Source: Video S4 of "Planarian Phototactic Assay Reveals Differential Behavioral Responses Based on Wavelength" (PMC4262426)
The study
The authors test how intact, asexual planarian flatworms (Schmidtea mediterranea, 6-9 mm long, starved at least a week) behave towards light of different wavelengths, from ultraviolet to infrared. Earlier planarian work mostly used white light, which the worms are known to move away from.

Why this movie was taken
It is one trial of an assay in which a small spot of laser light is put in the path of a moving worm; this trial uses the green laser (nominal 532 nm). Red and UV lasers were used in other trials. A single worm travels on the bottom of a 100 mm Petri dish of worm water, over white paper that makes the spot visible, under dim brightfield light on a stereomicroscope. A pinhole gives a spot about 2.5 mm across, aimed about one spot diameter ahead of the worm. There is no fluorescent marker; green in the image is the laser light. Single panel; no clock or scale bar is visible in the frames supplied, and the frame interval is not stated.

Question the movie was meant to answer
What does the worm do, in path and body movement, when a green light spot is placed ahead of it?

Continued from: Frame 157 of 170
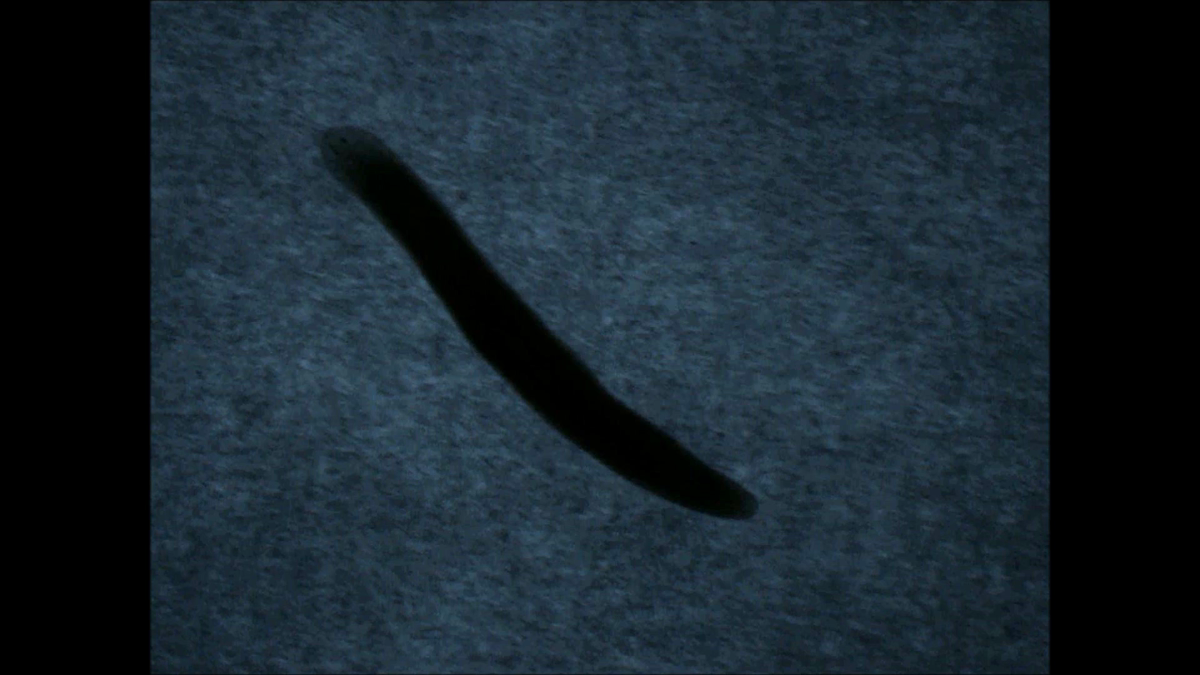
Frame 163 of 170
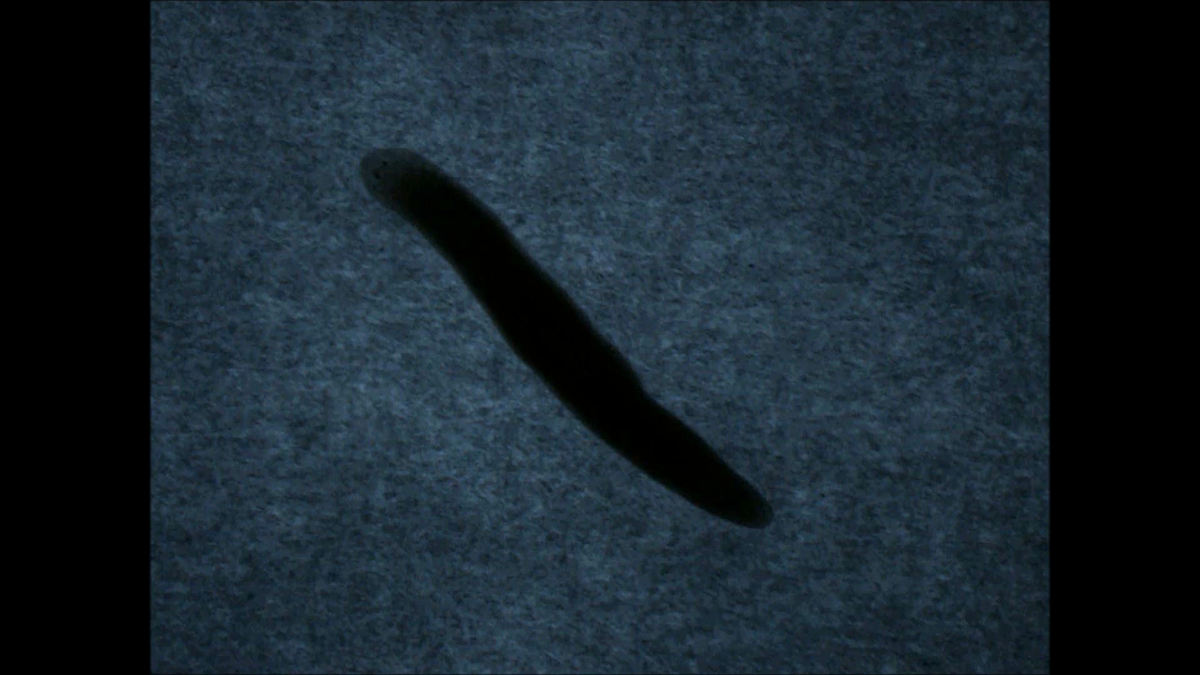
The worm shortens by pulling its rear forward, while its head still advances. In the field the head seems to slip back, but the dish is still being moved and the floor slides farther than either end. Against the floor the head gains an ordinary step, whereas the tail moves more than twice as far, its largest step of the trial. The body loses about 6 percent of its length in this one update, the mid-trunk widens by roughly a tenth, and the notch in the flank behind it deepens.

Moving the dish would carry both ends together, so contraction of longitudinal body-wall muscle, hauling the tail up behind the head, is the likelier cause. It is a departure from plain gliding, in which body length stays constant, but it is not a recoil. Noxious stimuli can make planarians switch to scrunching, a gait of repeated, much larger length oscillations (PMC6894859); a single small shortening does not show that.

The neck bends a little further toward the spot's former side, giving the body a gentle S-shape. With no green light present, handling of the dish is a plausible trigger for the shortening; ordinary exploratory movement or a delayed response to lights-off remains possible.

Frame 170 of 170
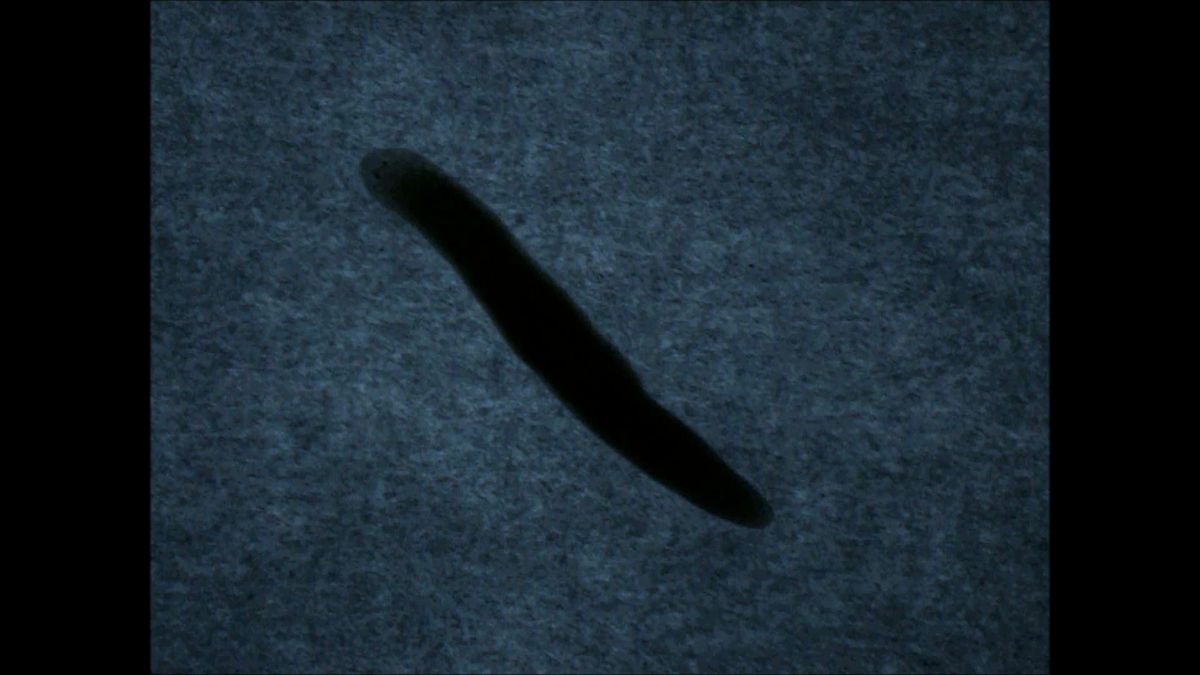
The worm shows no further change: its head, eye dots, flank notch, tail and the floor texture all keep the same positions to the end. This is the last image being held, so it cannot show whether the worm glided on, or whether the slight shortening and S-shaped bend were relaxing or growing. The cause of that shortening stays open.

Across the whole trial, the worm glided steadily toward the green spot until its head reached the bright halo, then bent its front end away, by up to about 70 degrees, and steered around the spot without a stop or recoil. It drifted back toward its earlier heading once the spot lay behind the head. That sequence fits detection of green light at the head, driving muscular steering while cilia kept propelling the body. The eyes are the likely sensors: in other work on this species, removing both eyes significantly reduced avoidance of green light but not of near-UV (PMC5536891). One trial with a hand-moved spot and no unlit control cannot by itself exclude exploratory turning, warming or extraocular sensing.

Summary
A planarian glides on ventral cilia beating against mucus and steers with body-wall muscle; its two eyes feed a brain that can compare the sides. Those mechanisms are known from other work; the movie shows only the behaviour. The frame interval is unknown, so times are frame numbers. New images come every six frames, and every fifth step is short through uneven sampling. The dish moves until about frame 25, but against the floor the worm glides throughout, about 4 percent of its length per image. The spot appears by frame 8, and the worm approaches it through frame 67, with small head swings. From frames 67 to 79 its lit head begins pointing past the spot; by frame 91 it has turned sharply and by frame 103 points about 70 degrees from its approach. The tail keeps advancing and body length stays within a few percent. The trunk follows the head's curve around the spot, while from frame 109 the head swings partway back toward the spot's side. The light is gone by frame 145, yet the return continues. From frame 157 to 163, as the dish is moved again, the rear is pulled up and the body shortens by about 6 percent into a gentle S-shape. Frame 170 is a held image.

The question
The worm approaches the green spot, bends its head away as it reaches the bright halo, and detours around it without stopping, recoiling or crossing the bright centre. Frames 55 and 67 show the approach, 79 to 103 the turn, 97 to 133 the detour. The trunk's course ends about 35 degrees from the approach. A detour of less than 90 degrees is what later work scored as a moderate response, given to green by about three-quarters of worms (PMC5536891). The movie answers the descriptive question clearly for this trial. It answers only partly whether green light caused the turn: timing and direction fit, but this is one worm, with a hand-moved spot and no unlit control. The companion trials help. With the red spot a worm glides straight through, so a bright spot alone need not cause a detour; with the UV spot a worm doubles back before reaching it. Warming is not excluded. Sensing by the eyes is inferred here, but supported by reduced green avoidance after eye removal (PMC5536891).

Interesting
1. The turn redirects the front without visibly slowing the tail (frames 79–103). Steering muscle and ciliary propulsion may be controlled separately. Moderately sure of the behaviour, less of the mechanism. Test: track head and tail speed at a known frame rate across light intensities, and image ciliary beating.

2. The head approaches with the spot within about 10 degrees of straight ahead and turns strongly only after a sway puts the spot to one side. Turning away stops once the spot lies about 130 degrees off the heading (frame 103), just as the floor beside the head goes dark. In *Dugesia japonica*, left-right comparison works from about 15 to 130 degrees (PMC6155068), so eye geometry could set both start and end; falling light explains the end equally well. Low to moderate confidence: *S. mediterranea* eyes have a wider binocular field. Test: hold a spot at fixed angles and equal intensity.

3. The trunk passes the halo's fringe with a lit flank, without bunching or bending away (frames 97–133), and the head returns partway even after lights-off (frames 145–157). Green avoidance may depend on light at the head and fade with it; green light on the tail gave no response elsewhere (PMC5536891). Low confidence from this movie, because the flank received weak light and the spot moved. Test: equal doses at head or trunk of intact and eyeless worms, with a fixed spot, timed switch-off and sham trials.

